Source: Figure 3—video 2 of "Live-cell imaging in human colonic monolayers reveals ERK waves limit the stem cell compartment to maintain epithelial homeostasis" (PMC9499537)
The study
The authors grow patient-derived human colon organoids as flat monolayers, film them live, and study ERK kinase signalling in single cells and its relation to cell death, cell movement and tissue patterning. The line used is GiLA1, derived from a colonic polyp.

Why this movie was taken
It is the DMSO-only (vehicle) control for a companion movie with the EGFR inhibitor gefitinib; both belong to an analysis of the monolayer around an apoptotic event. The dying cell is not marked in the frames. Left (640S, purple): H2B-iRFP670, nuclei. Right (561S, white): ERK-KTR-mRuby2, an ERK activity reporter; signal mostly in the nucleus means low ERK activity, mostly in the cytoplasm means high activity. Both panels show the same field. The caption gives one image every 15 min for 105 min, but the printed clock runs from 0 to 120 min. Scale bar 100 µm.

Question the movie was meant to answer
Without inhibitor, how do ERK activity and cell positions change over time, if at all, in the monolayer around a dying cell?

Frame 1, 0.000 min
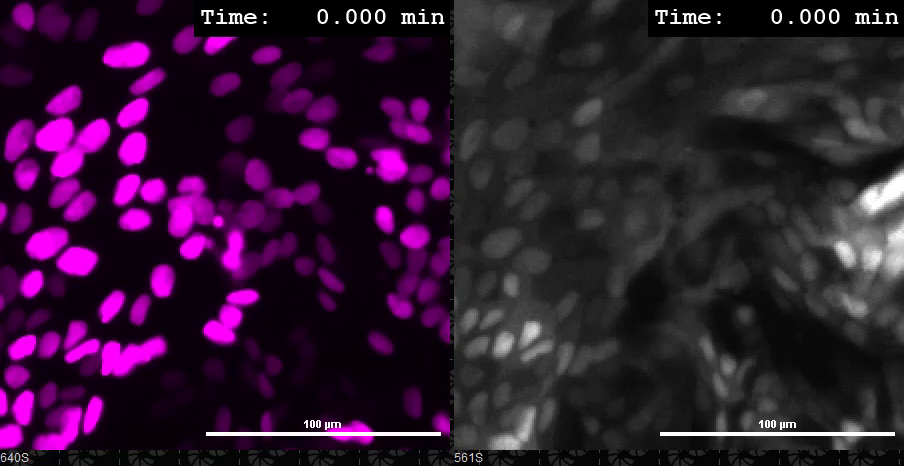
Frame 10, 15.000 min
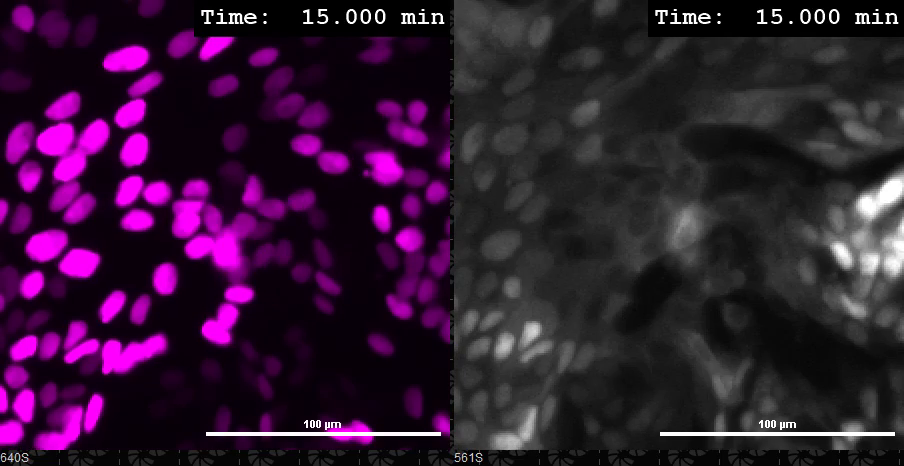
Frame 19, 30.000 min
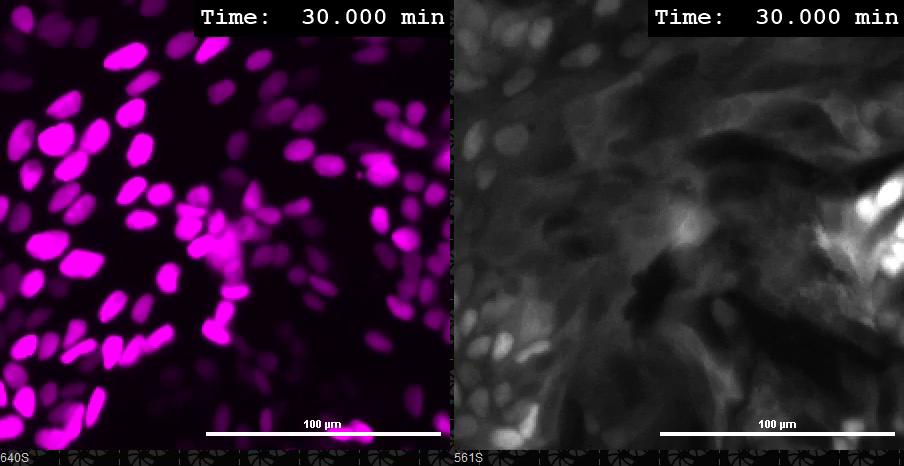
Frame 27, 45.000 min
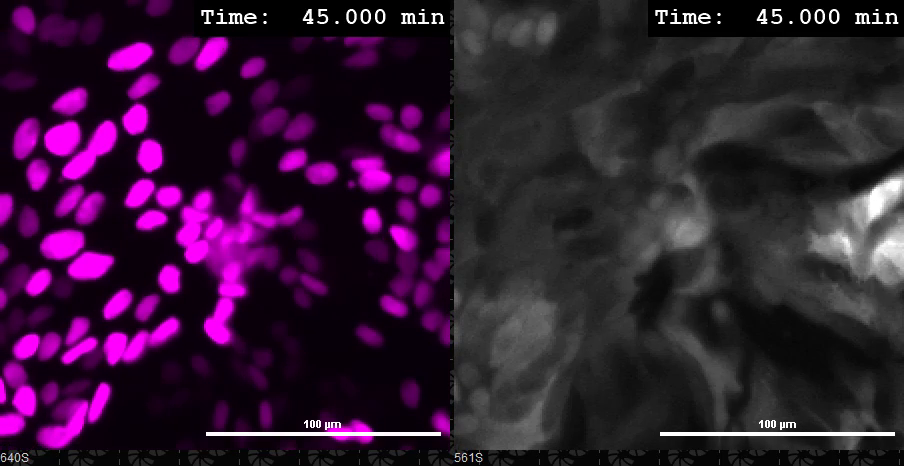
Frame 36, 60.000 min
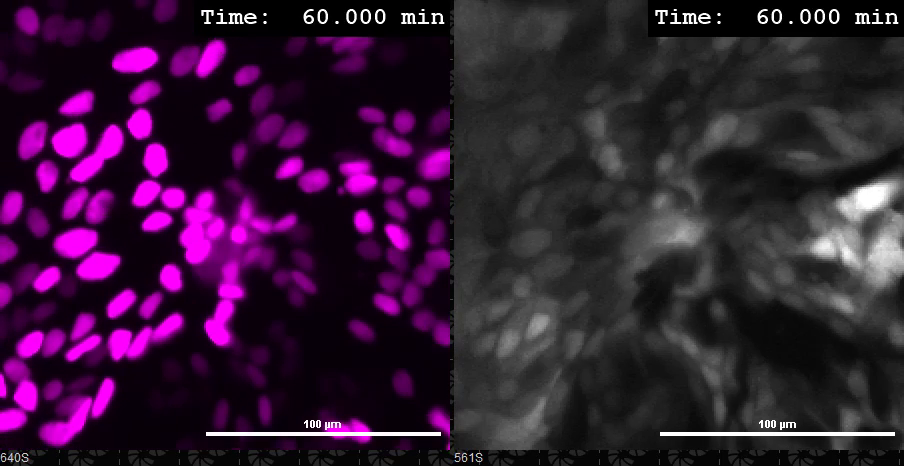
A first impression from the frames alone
Convergence is far too large to be the filling of one dead cell's space. The frames show nuclei on most sides moving inward while central nuclei become packed and overlapping. The notes measured a median of about 11 µm. As a rough calculation, an 11 µm inward shift of a full ring starting at 50 µm radius removes about 3,000 µm² of area, well above one cell's footprint and above the roughly 700 µm² by which the KTR-poor areas shrank. Inference: cells must be compressed, heightened, piled up or folded, so the site may be becoming a contractile node or three-dimensional mound, with the death as trigger, participant or consequence.

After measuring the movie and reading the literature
One cell's death compacts the surrounding cell sheet
In two filmed events in human colon cell sheets, the cells around a dying (in one film, presumed dying) cell crowd inward by roughly ten cells' worth of area, far more than one dead cell could leave, so the sheet appears squeezed rather than just patched.

When a cell dies in an epithelium its neighbours close over the space. The first reader noticed that in this vehicle-control movie nuclei travel too far for that alone, and proposed a contractile node or mound.

What cannot be tested comes first. There are no z-stacks, membrane marker or force data, the dying cell is unmarked, and filming starts too late to show what preceded it. Cause, height and persistence are therefore inference.

The convergence holds. The file contains nine images over 120 min. Of 127 nuclei, 90 were followed throughout and 85 of these moved inward, by a median of 11.4 µm across all 90. A circle of 45 µm radius carried with the tissue shrank from 6361 to 3856 µm², and polygons of tracked nuclei agree. At about 240 µm² per cell this is ten footprints; one dead cell plus closure of dark areas (466-978 µm²) leaves 1300-1800 µm². The method recovered a synthetic contraction, and the single gefitinib field barely changed.

Where the area goes is only partly settled. Nuclear outlines shrank by about a quarter at 25-45 µm (11 nuclei) and not beyond 85 µm (30 nuclei). Haze and overlap grew within 12 µm of the centre, so local stacking is possible, but saturation or the corpse could do the same. The loss is broad, not a point sink, so folding is not needed as the main sink. Against simple compaction, counts rose less than predicted: 28 nuclei in the final 45 µm circle where about 34 or more were expected, and summed fluorescence fell 5-8%. Merged nuclei are the likely reason; loss of a few cells is not excluded. Only 1 of 9 core nuclei could be tracked.

Timing suggests a pulse following the ERK wave: inward steps peaked at 30-45 min near the centre, later outside, then faded. The innermost circle was however already shrinking in the first interval. In the paper's caspase-marked wave movie the sheet was first still, then lost 35-42% net within 100 µm and recovered slightly. There too, counts rose less than flow implies and nuclei blurred somewhat. So 2 of 2 wave events show the excess, in flow more clearly than in counts. Absolute scale differs between movies; percentages are safer.

The paper reports the convergence, plots it by PIV for apparently this field, and shows tens of µm of inward movement out to about 400 µm. The excess is implicit there; the authors speak of integrity and gap closure, and I found no area budget. That budget is all that is left as new. Key ERK-mechanics papers were not readable. Z-stacks with a membrane marker and longer filming would decide.

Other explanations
1. Filling of one dead cell's space only: about 10 footprints lost against 1; 5-7 left after dark-area closure. <5%.
2. Closure of real holes: dark zones shrank, but by at most about 40% of the R=45 loss, and may be low-expressing cells. Contributor; 8% as main cause.
3. Three-dimensional mound or fold as the main sink: core overlap and haze fit, and core nuclei could not be tracked (1 of 9). Against: the 60-80 µm ring stays sharp and the shrinkage is broad. 10% as main sink; about 45% as a local addition. Untestable without z.
4. Contractile node already pulling before the death: for it, the innermost circle was already shrinking in the first interval and there is no pre-death record. Against, motion spreads outward then fades, video 1 is still beforehand, and Fig 3D shows about 2.5 h without inward motion before its event. 8%.
5. Removal of several cells, not one: nuclear counts fall short by roughly 4-8 of 34 and summed H2B falls 5-8%. Merging and saturation explain this more simply, but a few extra losses would cover part of the excess. 8% as main cause.
6. Tracking, drift or focus artefact: synthetic test passed, two methods agree, gefitinib flat. 2%.

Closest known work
PMC9499537 (opened): the source and the nearest. Same convergence, ERK wave, outward spread and gefitinib block. What is left as new is only the area budget (about ten footprints; 35-42% in video 1) and nuclear shrinkage, in 2 events.
PMC8789724 (opened, passages): review of mechanics after apoptosis; immediate neighbours' actomyosin and lamellipodia compress the corpse. Differs: no many-row area accounting in the passages read.
Abstract only: PMC7810754 (extrusion closure by lamellipodia and cables, local); PMC11308913 (apoptosis-induced ERK waves in MCF10A); PMC7892579 (model of force under travelling ERK waves); PMC7935486 (ERK waves and multicellular flow in cochlea).
Gagliardi 2021, Valon 2021 and Hino 2020 are cited by the source but were not found in the searches and not read; any of them may already state the compaction.

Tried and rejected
Point sink at the corpse: rejected, loss is broad. Flow artefact: rejected by synthetic contraction. Drift: cannot give all-sided convergence. Pre-existing contraction: not favoured but not excluded in the main movie. Mound as main sink: not favoured, untestable. Counts in fixed circles rose less than the flow predicts in both movies (main R=45: 25 to 28; video 1 R=100: 32 to 36); I attribute this mainly to merged nuclei, not proven. One annotated frame of video 1 was in the flow series, left out of the counts.

